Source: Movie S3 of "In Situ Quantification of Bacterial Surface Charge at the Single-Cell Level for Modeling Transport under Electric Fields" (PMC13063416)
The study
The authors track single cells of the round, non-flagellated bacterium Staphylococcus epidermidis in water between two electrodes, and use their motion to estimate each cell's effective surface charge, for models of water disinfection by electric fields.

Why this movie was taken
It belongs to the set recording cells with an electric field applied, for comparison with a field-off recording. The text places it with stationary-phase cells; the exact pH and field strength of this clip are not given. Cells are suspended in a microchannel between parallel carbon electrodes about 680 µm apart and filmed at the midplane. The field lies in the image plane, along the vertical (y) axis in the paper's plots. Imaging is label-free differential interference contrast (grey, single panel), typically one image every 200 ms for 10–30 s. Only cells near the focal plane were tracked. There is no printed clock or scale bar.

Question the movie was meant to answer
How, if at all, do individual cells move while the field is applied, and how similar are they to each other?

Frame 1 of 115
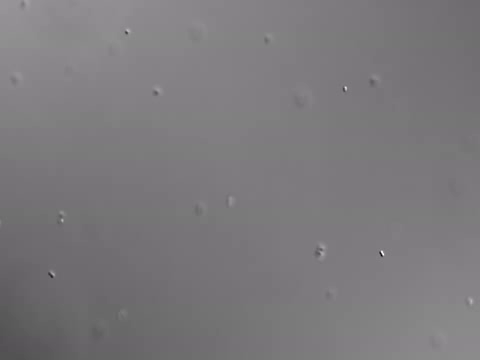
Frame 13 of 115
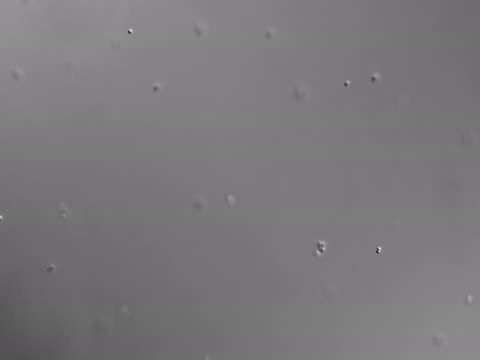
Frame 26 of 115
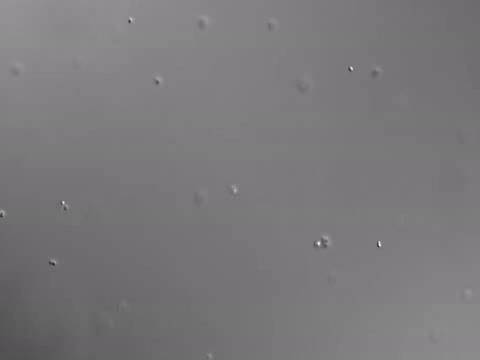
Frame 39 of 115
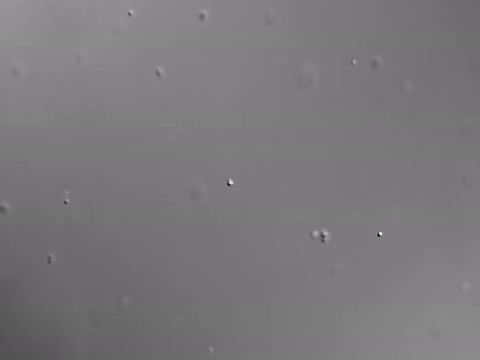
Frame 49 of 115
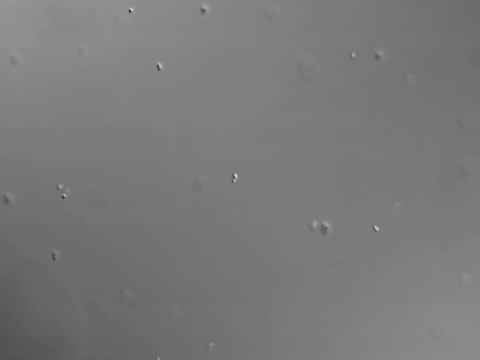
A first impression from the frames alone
Drift may depend on which side of focus a cell lies, a pattern short intervals hide. Notes 8 and 10 dropped the depth idea because blurred and sharp cells did not differ consistently over short intervals. Read by eye over the whole clip, the bodies that stay dark-centred and blurred advance roughly a quarter to a third less than most sharp cells. Pale, bright-centred blurred bodies keep close to the sharp pace from about frame 49 on. In DIC, opposite defocus looks probably mark opposite sides of the focal plane. Pooling all blurred bodies could therefore cancel a one-sided shear. The central group goes from pale, through sharp, to dark-centred, and is among the slower bodies after frame 101, as this idea predicts, though that stretch is short and noisy. Uniform electrophoresis of similar cells would not depend on depth; electroosmotic, return or pressure-driven flow would. If real, part of the apparent charge spread is flow profile. Caveats: few bodies, the sharp lower-right pair is also fairly slow, and some dark bodies are clusters.

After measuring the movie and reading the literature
Cells on one side of focus drift slower
In one clip of bacteria drifting in an electric field, all 11 bodies whose dark blur puts them on one side of focus moved slower than the typical other body, and one of four other field-on clips shows the same clearly, so some of the speed spread read as cell charge may reflect height in the chamber; the cause is untested.

What cannot be settled here: the movies carry no height calibration, tracer beads or focus scan. Side of focus is inferred from the look of the blur, and the cause of any speed difference is untested.

The authors read each cell's drift speed as its surface charge. The first reader noticed that cells blurred with a dark centre seemed slower than sharp cells and than cells blurred with a bright centre, looks that in DIC usually mark opposite sides of focus.

I tracked all bodies automatically and assigned blur sign by computer. Of 28 bodies, 11 were dark-blurred, and 11 of 11 moved slower than the median of the other 17 (means 0.49 v 0.64 px/frame, p=0.0035). The whole population speeds up during the clip; with time and position adjusted the deficit falls to about 0.11 px/frame (permutation p 0.005-0.012; interval -0.19 to -0.03). Sideways motion shows no split, and an equally faint pale body keeps full speed. Against this, four non-dark bodies are equally slow, one marginally dark body is fast, only four bodies are pale, and bodies that turned dark did not consistently slow (8 bodies, mean -0.03).

Among four other field-on movies, one repeats it clearly. In si_005 the 40 moving tracks give rho 0.62, p=2e-5 (dark 0.19, sharp 0.36, pale 0.36), above a bed of 223 immobile blurred peaks, 62% with dark cores. If that bed is cells on glass, the dark side is the wall side; but slow dark cells there may simply be loosely held. si_003 has three slow dark bodies, yet its pale bodies are slow too. si_006 and si_007 do not show it, and the signed-radius slope in si_006 is reversed. With the field off, si_002 shows no y effect but a sideways drift weaker in dark bodies.

The leading account is sheared flow near glass, probably electroosmosis added to electrophoresis; leftover flow and near-wall drag or sticking remain open.

The paper does not report this. It dismisses electroosmosis by distance from the electrodes, does not discuss the glass faces, gives no focal height, and attributes the spread to charge. Figures 1-4 show nothing by depth; Fig 5 was not viewed. Height-dependent apparent mobility in closed cells is textbook, and PMC11053090 tested height explicitly and found no difference. This is a known confound seen in one clip and supported by a second, worth a height scan with neutral beads before the charge spread is taken at face value.

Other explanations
1. Field-independent leftover or convective flow with no slip at the wall. For: si_002 (field off) has a sideways drift, weaker in dark bodies. Against: none along y there. 0.2.
2. Near-wall drag or transient sticking without bulk shear. For: immobile bed in si_005, where several dark tracks barely move. Against: main-movie dark bodies move steadily. 0.2.
3. Slow bodies are clusters or weakly charged cells that happen to be dark. For: #14 is a cluster at 0.50; si_003 dark set includes a large aggregate. Against: large cluster #31 is among the faster dark bodies (0.585); the sign pattern recurs in si_005. 0.1.
4. Tracking or codec lag on faint bodies. For: the file is heavily compressed; two of the faintest dark bodies (#1, #8) are the slowest. Against: equally faint pale bodies keep pace. 0.07.
5. Brownian chance; the grouping idea also came from this clip. Against: p about 0.01 and replication in si_005. 0.07.
6. Common acceleration (0.52 to 0.69 px/frame) with dark bodies sampled early: a real confound that cuts the deficit from 0.15 to about 0.11 but does not remove it.
(Shares overlap; several may act together.)

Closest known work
Nearest opened: PMC11053090 (passages): microelectrophoresis of condensates compared 100 um above glass with the glass surface and found no significant velocity difference. Same: checking apparent electrophoretic speed against height to test for electroosmosis. Differs: their result was negative, objects are condensates. PMC4415775 (passages): single-vesicle on-chip electrophoresis with a channel coated to suppress electroosmosis; no depth profile in the passages read. PMC13063416 (source, opened): no depth analysis. PMC6187532 (abstract only): electroosmosis and electrophoresis are both linear in and parallel to the field. Depth-dependent apparent mobility in a closed cell ('stationary level') is textbook knowledge, not checked in a paper here. Left as new: only that one clip of this bacterial charge assay, with a second clip in support, shows a speed difference by DIC blur sign that the paper does not mention.

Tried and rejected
Image position: no rank trend with x or y (p>0.6), adjusted for anyway. Unsigned blur: weaker than signed in the main movie (rho -0.43 v 0.55), but stronger than signed in si_003 (-0.51), so not rejected there. Body size alone: cluster #31 argues against. Within-body transitions: main -0.03 (8 bodies), si_003 -0.07 (3), si_006 -0.39 (3), si_007 +0.31 (2), si_005 first pass +0.05 (16, dominated by tracks on the static bed): no consistent sign. First si_005 pass (dark 0.00) was the immobile bed and was discarded, redone on median-subtracted frames. Signed radius is a poorer proxy than core contrast (rho 0.47, p=0.012 in main), so no shear rate is claimed. A scatter plot failed.

